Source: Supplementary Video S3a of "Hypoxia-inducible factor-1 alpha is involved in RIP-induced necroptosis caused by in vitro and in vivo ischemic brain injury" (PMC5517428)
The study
The authors model stroke in culture with the mouse hippocampal neuronal line HT-22. Cells are deprived of oxygen and glucose (OGD), then returned to normal oxygen and medium (reoxygenation). Inhibitors of different kinds of programmed cell death are added to test which kinds occur.

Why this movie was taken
It is one of three treatment movies (zVAD, GSK'872, both). Here, after 14 h of OGD, cells received 10 µM zVAD-fmk, an apoptosis inhibitor, at the start of reoxygenation. Single panel: label-free digital holographic microscopy (HoloMonitor M4, 633 nm laser) shown as a tilted 3D view. There is no fluorescent marker; the colour bar, from black/dark red to yellow, runs from 0.56 to 5.19 µm and appears to code cell height (optical thickness). The horizontal scale spans 215.5 µm. Images every 20 min during 9 h of reoxygenation, 30 frames; no clock is printed and the match of frames to time is approximate.

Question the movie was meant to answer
How do the shape and number of OGD-exposed HT-22 cells behave during reoxygenation in the presence of zVAD?

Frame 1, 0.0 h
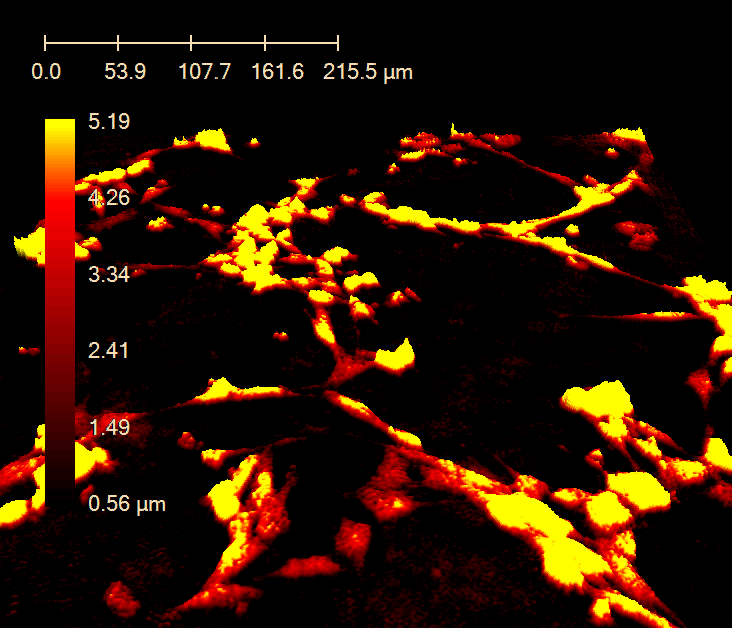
HT-22 cells are adherent, dividing cells of the mouse hippocampal line. Healthy ones spread on the substrate, extend processes to their neighbours, and hold their volume with ATP-driven ion pumps. Fourteen hours without oxygen and glucose starve those pumps. Restoring both revives respiration, but in other neuronal models it also brings reactive oxygen species and calcium overload (PMC4754490) that can commit cells to die. zVAD blocks caspases and so should suppress apoptosis. Because caspase-8 also restrains RIPK1 and RIPK3 (PMC7206185), blocking it can leave necroptosis available, in which MLKL ruptures the plasma membrane. The movie therefore asks whether cells survive, or still swell, burst or detach. Contrast is optical thickness, so it reflects both height and how dense the contents are.

At the start of reoxygenation many cells are still attached and connected: strands of elongated cells and thin processes link clusters across bare substrate. OGD itself probably made this net, because in the paper's OGD movie a layer of separate cells draws together into similar strands without any inhibitor. Cell condition is mixed. Some cells remain low and spread, while many bodies in the clusters are compact and reach the top of the height scale, which hides how tall they really are. Small, separate lumps around the upper cluster could be rounded whole cells, or shrunken cells and fragments left by OGD. Rounding could mean injury, weakened adhesion or mitosis, and one frame cannot separate these.

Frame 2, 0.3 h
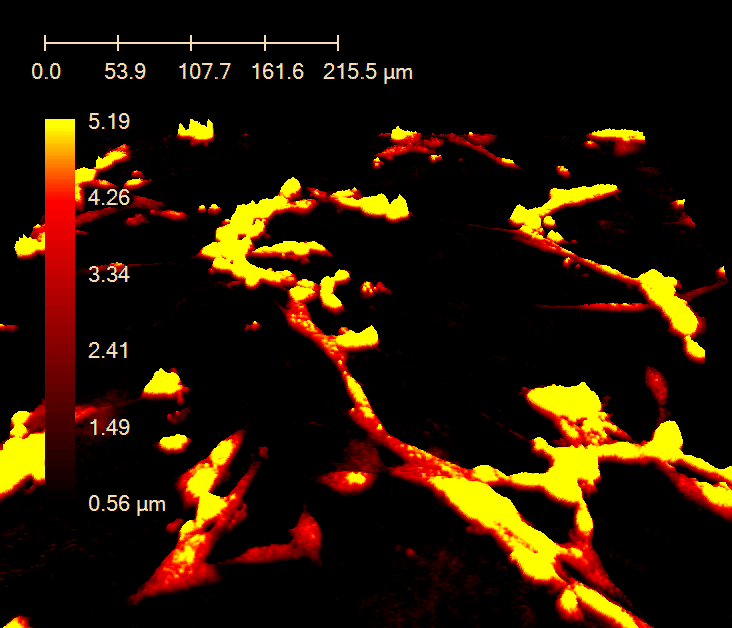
The surviving network is pulled into fewer, thicker strands. The long chain of cells running from the upper cluster toward the right has parted, leaving thick stumps at both ends. The elongated cell that bridged toward the centre has lost its process, and a compact body remains. In the lower right cluster, bodies that were separate have drawn together into a continuous, branched mass, and many lumps around the upper cluster now form a continuous arc. The share of the view that cells occupy falls from about 27% to 23%. The likely driver is actomyosin tension, perhaps strengthened as respiration restores ATP, acting on cells whose grip on the substrate OGD weakened.

Handling probably contributes. The field itself has shifted by roughly 20 µm, and the GSK'872 and combined-treatment movies open with a similar jump and the same loss of area. The first frame may therefore predate the medium change, so shear could have snapped thin links, the true interval is uncertain, and zVAD cannot be given as the cause. Swelling could add to the height, which the scale cannot show.

Some low, spread cells at lower left keep long extensions, so contraction is not universal. No cell visibly bursts, so this is not evidence of necroptosis.

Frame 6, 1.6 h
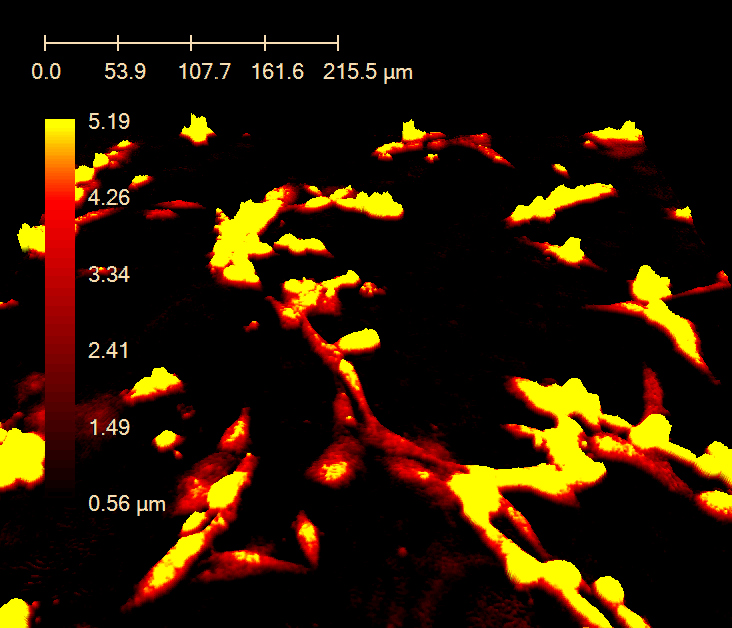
The surviving cells are actively moving and reshaping, which needs ATP and a working cytoskeleton. Restored respiration is a plausible source of that ATP, but cells in the paper's OGD movie also reshape, so movement alone does not prove it. In the lower right cluster, the branch running down to the diagonal strand thins and lets go between about 0.9 and 1.2 h, and its stump draws back into the cluster. A low spindle-shaped cell becomes distinct beside the strand. At lower left, the bent, spread structure resolves into two tapered bodies. The arc's lower arm also parts, and the long process at upper right shortens into a compact body with short tails.

Consolidation is therefore no longer the only trend: cells are also separating and extending. Links still part long after the medium change, so traction and retraction explain these breaks better than shear.

Rounded bodies now stand out along the lower strand. They could be injured, loosening or entering mitosis. I see no clear bursting or widespread loss, so zVAD-treated cells show no obvious wave of lytic death yet.

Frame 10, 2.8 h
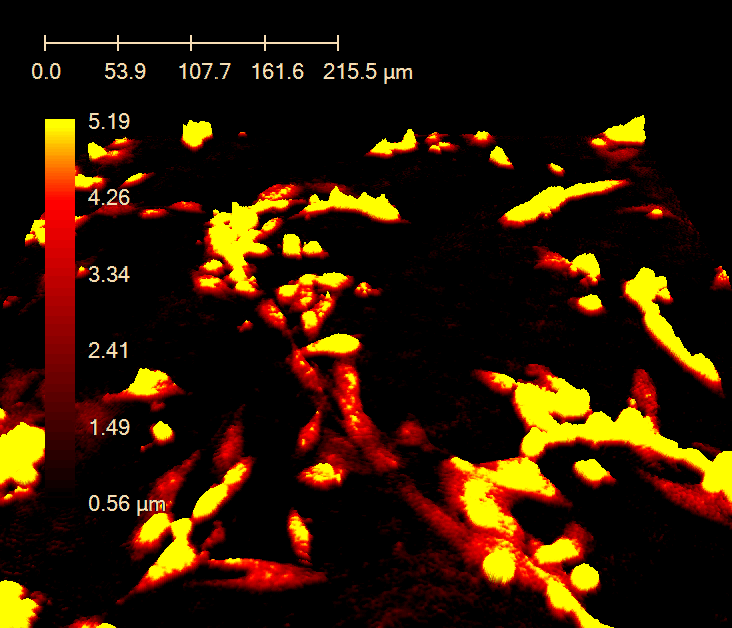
The cells are now diverging: some flatten back onto the substrate while others round up or break apart. In the lower right cluster, the cells of the left strand spread. Their tall cores shrink as broad low margins grow around them, which suggests renewed adhesion and actin-driven protrusion; a baseline drift could exaggerate the thinnest margins. The bridge to the neighbouring branch narrows to a slender contact by 2.8 h but still holds. One compact body separated earlier, by 2.2 h, and stays isolated but attached. In the centre, the joined strand loosens into individual spindle-shaped cells.

At upper right, a thin extension beside the tall cell disappears between 2.5 and 2.8 h and a compact body sits in its place, so it was probably a slender cell that lost its grip and contracted.

The upper cluster also breaks into small lumps. These could be separating cells or blebbing, shrunken ones; with caspases blocked, blebbing would not by itself prove apoptosis. No cell collapses as expected after membrane rupture, so necroptosis remains undemonstrated.

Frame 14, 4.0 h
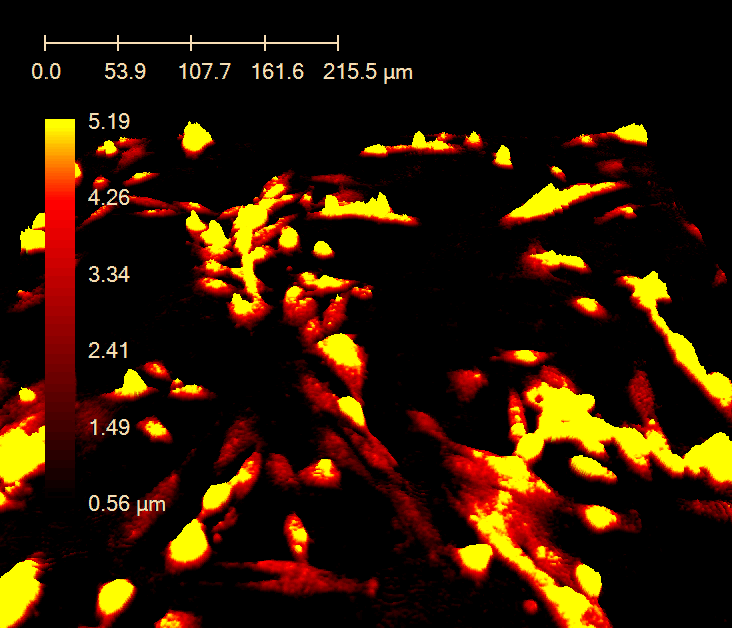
Many cells are regaining their grip on the substrate, and for some of them rounding up proves reversible. In the lower right cluster, the left strand's tall cores keep sinking while a low sheet of cytoplasm fills the bay beside it, as expected if actin-driven protrusion is building new adhesions. The narrow contact between this strand and the neighbouring branch persists through 4.0 h, so spreading does not yet break it. Two cells leave the upper part of that branch by 3.1 h as compact bodies. One then stretches into a spindle; the other becomes low and diffuse, which could be flattening or loss of contents. A body freed from the strand rounds up and by 4.0 h has a low extension.

In the upper cluster, lumps resolve into tapered, branching shapes, which favours many of them being intact cells rather than blebs or fragments.

Recovery is uneven: at lower left, an elongated mass separates into two compact bodies after 3.4 h. These could be neighbours parting and contracting, or a division. I still see no clear rupture.

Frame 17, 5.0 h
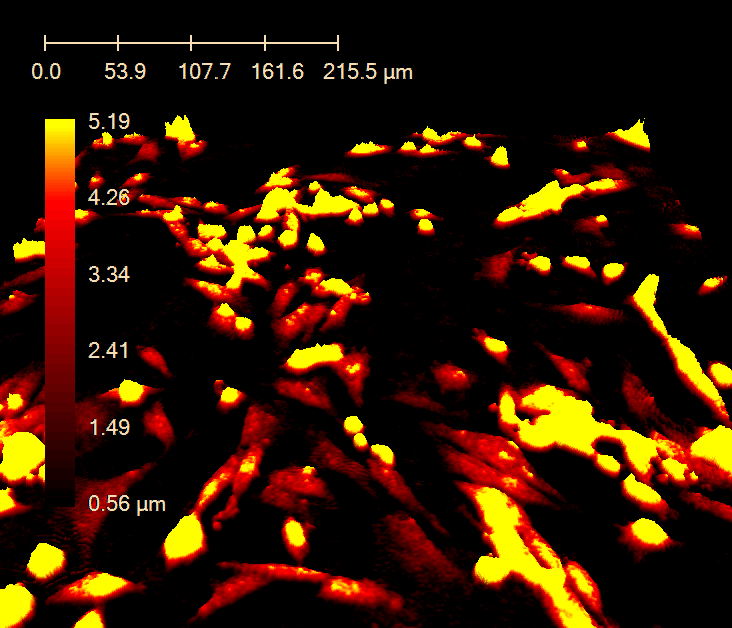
Rounding up now leads to different outcomes in different cells. In the centre, a body beside the diagonal strand pulls free and becomes spherical by 4.3 h, stays so at 4.7 h, and by 5.0 h a row of two or three smaller bodies lies in its place. Rounding followed by splitting fits mitosis, but the unequal pieces also fit fragmentation or blebbing; respreading daughters would favour division.

Other cells show recovery. A compact body at right sinks into a low spindle by 5.0 h, as does a cell that leaves the top of the branched cluster, so adhesion and protrusion are probably still working. The spindle beside that cell contracts again, so respreading is not always lasting.

In the left strand, the upper cells flatten into parallel spindles, losing their contact with the branch by 5.0 h, while the lower part thickens. The sheet I described was therefore probably several overlapping cells. Knobs on the branch's right end could be blebs. No clear rupture is visible.

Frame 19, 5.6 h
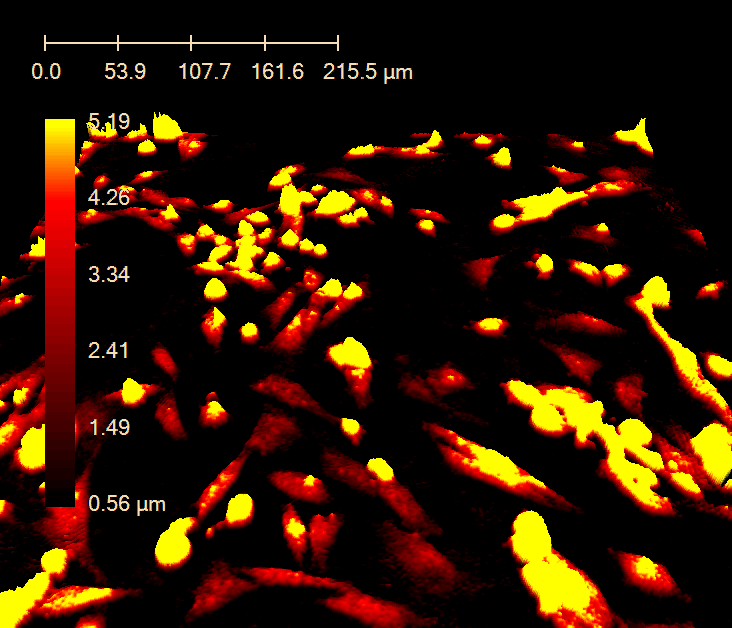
Contraction has returned in cells that had been spreading, so regained adhesion is still unstable. In the left strand, the parallel spindles stay low until 5.3 h, then draw together into one narrower, thicker bundle by 5.6 h, while the tall cells below pull away and round into lobes. Actomyosin tension outpacing adhesion probably explains this; swelling could contribute to the lobes. The neighbouring branch opens gaps and becomes a knobbly chain. The knobs may be whole cells rounding individually or large blebs.

In the centre, a long, tall cell shortens by 5.3 h and then presses against its tapered neighbour. Nearer the lower left, one of two paired spindles rounds up, trailing a thin tail. The isolated body below the branch instead sinks and widens, so respreading continues too.

The small bodies I considered possible mitotic products are now two separated bodies, each beside or on a low spindle. Neither has clearly respread, so division remains unproven. I see no abrupt collapse suggesting membrane rupture.

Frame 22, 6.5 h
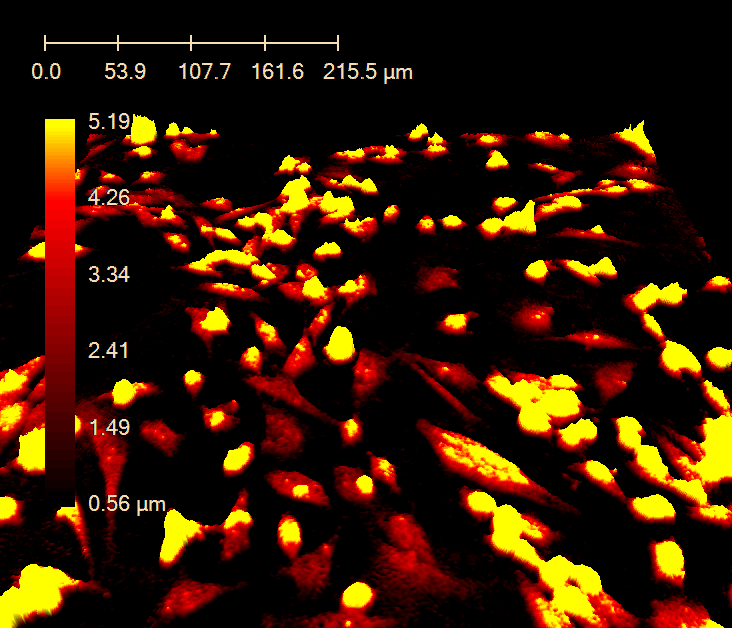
Contacts between cells are failing, so the network is breaking into separate units, some rounded and some spread. The branch keeps rearranging until 6.2 h, then parts by 6.5 h into a lobed cluster, an isolated body and separate chains. The long strand at far right also pinches into beads from 6.2 h. Contraction pulling on weakened junctions would explain both. Spreading resumes at the same time: the area cells occupy rises by roughly a tenth between 5.6 and 6.5 h, across the upper field as well as the right. Release from neighbours may therefore free cells to spread rather than simply mark decline.

Individual cells still reverse direction. The left strand's bundle flattens and widens again, so the contraction I noted was temporary, while the spread body below the branch becomes compact. Between 6.2 and 6.5 h, a low spindle near lower left is replaced by a compact body, and a rounded body appears where an arched, spread cell lay in the foreground. This fits retraction or mitotic rounding.

In the centre, one of the possible mitotic products becomes two bodies by 5.9 h, which separate and gain low margins. That mildly favours division, although overlapping cells could also part. I see no rupture-like collapse.

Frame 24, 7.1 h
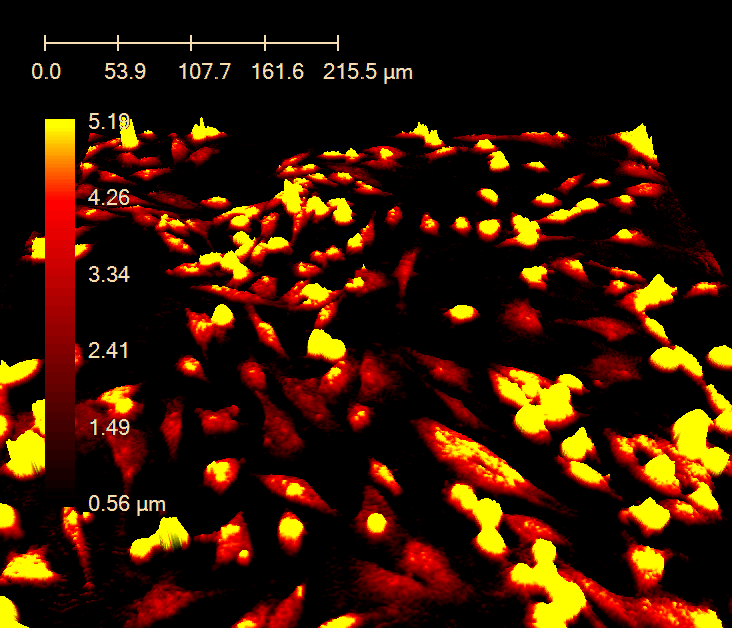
Some cells that came apart are now gripping the substrate again, so the breakup in my last note was partly a step toward respreading rather than simple decline. In the far right group, the chain separates into compact bodies by 6.8 h, and by 7.1 h a broad, low, uneven margin surrounds one remaining tall body. Renewed adhesion and actin-driven protrusion would explain this, though overlapping neighbours may contribute. The foreground body below it also loses height and gains low corners, as does the upper edge of the lobed cluster.

Contacts remain labile: the isolated body meets that cluster at 6.8 h and parts again by 7.1 h, when the lower strand also opens a gap.

In the centre, three bodies replace one tall, rounded body by 6.8 h; by 7.1 h two stay joined and a lower cell lies beside them. A division next to a neighbour is possible, but so is cell crowding. No rupture-like collapse is visible.

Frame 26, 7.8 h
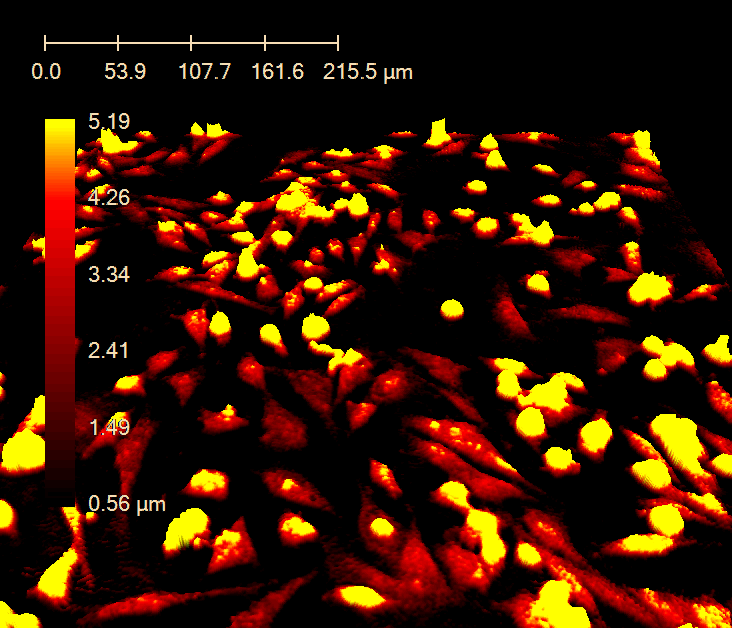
Neighbouring cells are taking opposite courses, so adhesion now seems to be decided cell by cell. In the left strand, the thick bundle loses height and opens into parallel low spindles by 7.8 h, while in the foreground a low spindle grows long extensions. Both fit working actin-driven protrusion and renewed grip. The far right group also resolves into slender spindles and tall bodies, so the "margin" I described around one cell was probably several overlapping neighbours.

Below that group, one compact body stretches by 7.4 h and stays elongated, while the cell above it elongates briefly and then rounds up by 7.8 h. Two bodies below the lobed cluster also round up, as does a central spindle; retraction, injury or mitosis could each explain this. The chain at upper right shortens into a knot by 7.4 h, then parts into lobes, consistent with tension on weak contacts.

Of the central bodies I considered division products, one is round and its neighbour irregular, which leaves division unproven. No rupture-like collapse is visible.

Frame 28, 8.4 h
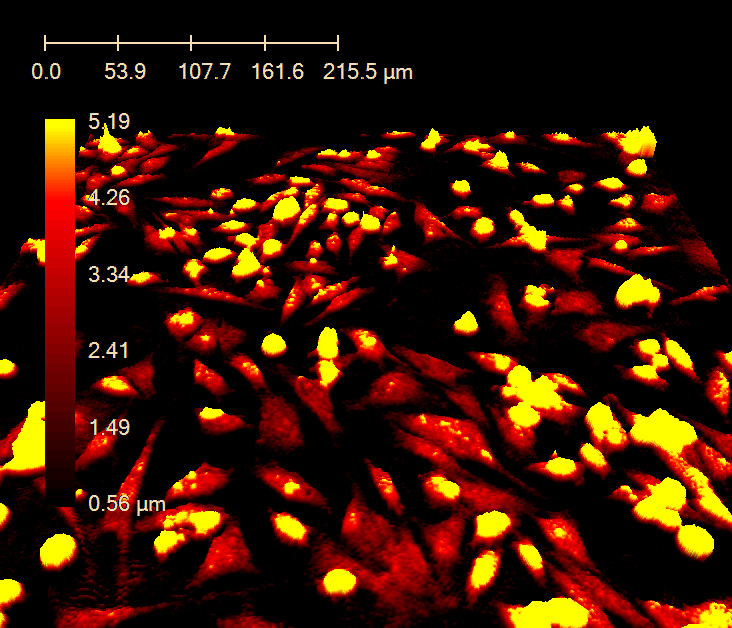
Two centrally placed rounded cells change shape in ways that make division more plausible, though still unproven. The isolated sphere becomes a dumbbell of two near-equal lobes by 8.1 h, as in cytokinesis, but by 8.4 h it is one peaked body; one daughter may lie behind the other, or a transient lobe or neighbour may have mimicked a split. Farther left, the round cell I left undecided appears to stretch into a rod at 8.1 h, then to show a waist by 8.4 h. That fits late mitosis, although it may include part of its irregular neighbour.

Elsewhere, adhesion still differs from cell to cell. The lower strand parts into separate compact bodies, and an elongated cell at lower left rounds up, consistent with contraction. A compact body below the lobed cluster sinks and gains a low margin that lasts beyond the noisy 8.1 h image, suggesting renewed spreading. No clear rupture is visible.

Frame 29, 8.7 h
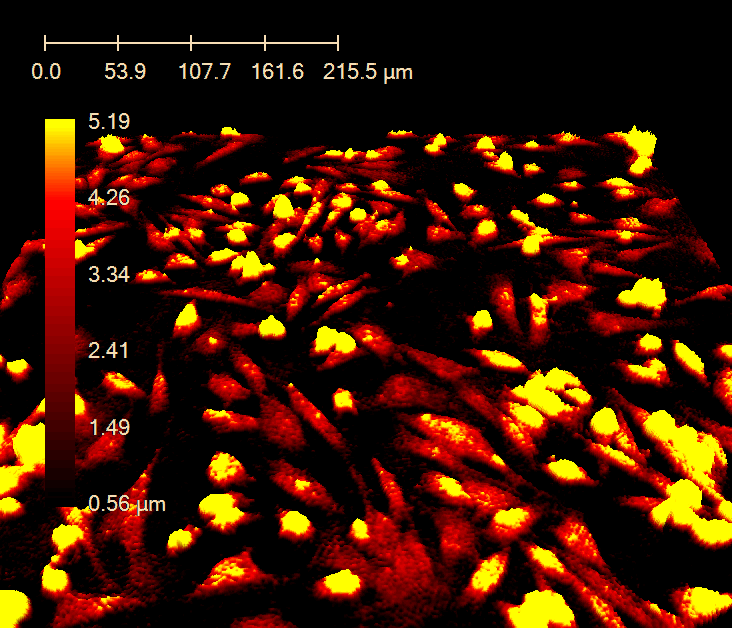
Cells are still switching between gripping and letting go nearly 9 h into reoxygenation, so the culture has not settled into uniform recovery or death. At lower left, a low, spread cell rounds up, and the tall group below it parts into a large lobed body and a small one. A spread cell nearer the centre also contracts into a peak. Retraction fits all three, though mitotic rounding remains possible.

Other cells spread: two compact bodies, one below the upper-right chain and one beside the lobed cluster, stretch into spindles, while a foreground cell loses height. Working adhesion and protrusion probably explain this.

The waisted central rod gives way to a two-lobed body, with a separate compact body nearby. The latter may be its lower lobe, but crowding prevents certainty. The isolated peaked body shows no clear pair of daughters, weakening my case for its division.

Many cells remain attached, with no clear rupture. Without a viability marker this cannot exclude necroptosis, and because cells also respread in the paper's untreated reoxygenation movie, it does not show that zVAD protected them.

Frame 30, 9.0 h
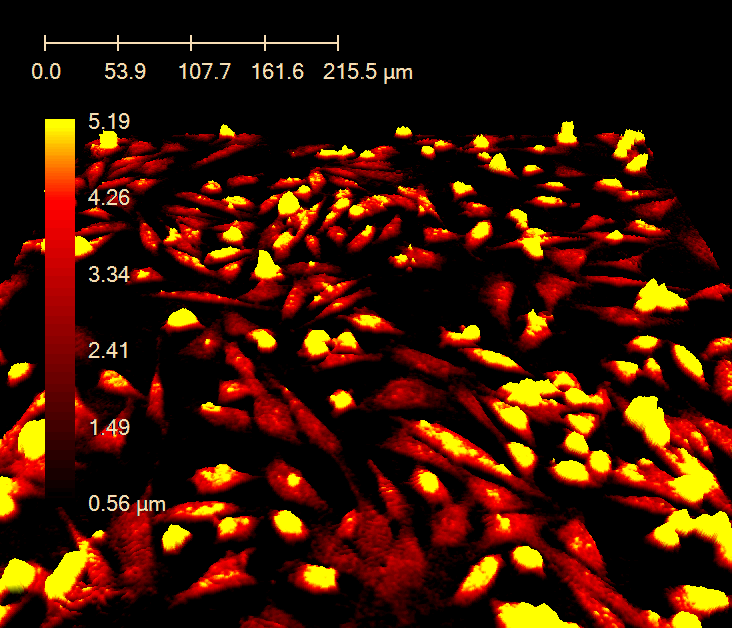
Cells in the crowded right-hand groups are coming apart while several isolated cells spread, so reoxygenation ends with the same mixed behaviour. The lobed cluster opens into distinct compact bodies, and the far right mass splits into a tall body, a lower arc and low spindles between them. Neighbours pulling on weak contacts would explain this, though cell migration may also contribute.

At left of centre, two tall bodies give way to low, tapered cells, and in the right foreground another sinks into a broad sheet with a small central peak. Renewed adhesion and protrusion fit better than collapse, because the cytoplasm remains optically thick. Nearby, a spindle rounds up, probably by retraction or on entering mitosis.

The central two-lobed body is now two similar, adjacent bodies, which strengthens the case for division but does not prove it. The isolated body that once looked like a dumbbell is again uneven, a round lobe beside a lower, spreading one; this could be two daughters or one cell extending.

I see many attached, shape-changing cells and no clear rupture. Much of the rounding proved reversible, but the paper's untreated reoxygenation movie shows rounded cells respreading too, so zVAD need not be the cause.

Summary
HT-22 cells hold their shape by balancing actomyosin tension against adhesion and protrusion, all of which need ATP. Fourteen hours of OGD probably upset that balance: the paper's OGD movie, without inhibitor, ends in a similar net of strands. Reoxygenation with zVAD lets us watch the balance being renegotiated. At 0 h, cells form tall strands and clumps across mostly bare substrate. Thin links part and strands shorten by the next frame, but the field also shifts there, as in the other two treatment movies, so handling may contribute. By 2.8 h some cells flatten. By 5.6 h, many low spindles lie between the clumps, although other cells round up or contract again. By 9.0 h, low tapered cells lie throughout the field, with tall groups persisting mainly at right. In the tilted view, cells cover about 23% at 0.3 h, 27% at 2.8 h, 35% at 7.8 h and 41% at 9.0 h.

The culture therefore shifts from a clumped network to many separate, spread cells. Working adhesion and cytoskeleton, and probably restored energy supply, explain it. I saw no clear rupture.

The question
The movie answers partly. Shape is clear: cells change from strands and compact clumps (0 h) to mixed forms (2.8 and 5.6 h), then to mostly separate, low spindles with persistent rounded cells (7.8 and 9.0 h). Rounding is often reversible.

The number of distinguishable bodies roughly doubles between 0.3 and 9.0 h, with no wave of visible loss. True cell number is less certain because clumps hide cells, very thin cells fall below the height threshold, and cells can enter the field. The result fits survival and recovery. It does not show that zVAD is responsible: distinguishable bodies also about double, and spread area rises, in the untreated reoxygenation movie and in the GSK'872 and combined-treatment movies. Without a death marker, necroptosis cannot be excluded.

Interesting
1. Occupied area grows about 1.5-fold between 2.8 and 9.0 h while distinguishable bodies also increase; a slightly raised baseline after 8.1 h adds a little to the area. Clump dispersal, immigration and division could all contribute; a full doubling by division alone seems unlikely in 9 h. I am confident of the increase, not its cause. Nuclear-labelled lineage tracking, EdU and total dry mass would separate these.

2. The upper cluster is lumpy at 2.8 h but becomes a field of packed, tapered cells by 9.0 h. Compact clumps may shelter viable cells that later disperse. Confidence is moderate, because incoming cells could mix in. Photoconverting clumps at 0 h would show where their cells go; a viability dye would test whether they were alive.

3. Tall cells persist here while they flatten in the untreated movie. The area at the top of the height scale stays near 10% of the view throughout, but falls from about 9% to 3% without inhibitor, even though that movie's scale tops out lower. zVAD may keep injured, rounded cells attached, or crowding, starting density and the amount of injury may differ. The contrast is clear but rests on one field each, and the other inhibitor movies also keep tall cells. Matched fields with a vehicle control, a viability dye and live paxillin imaging would test this.

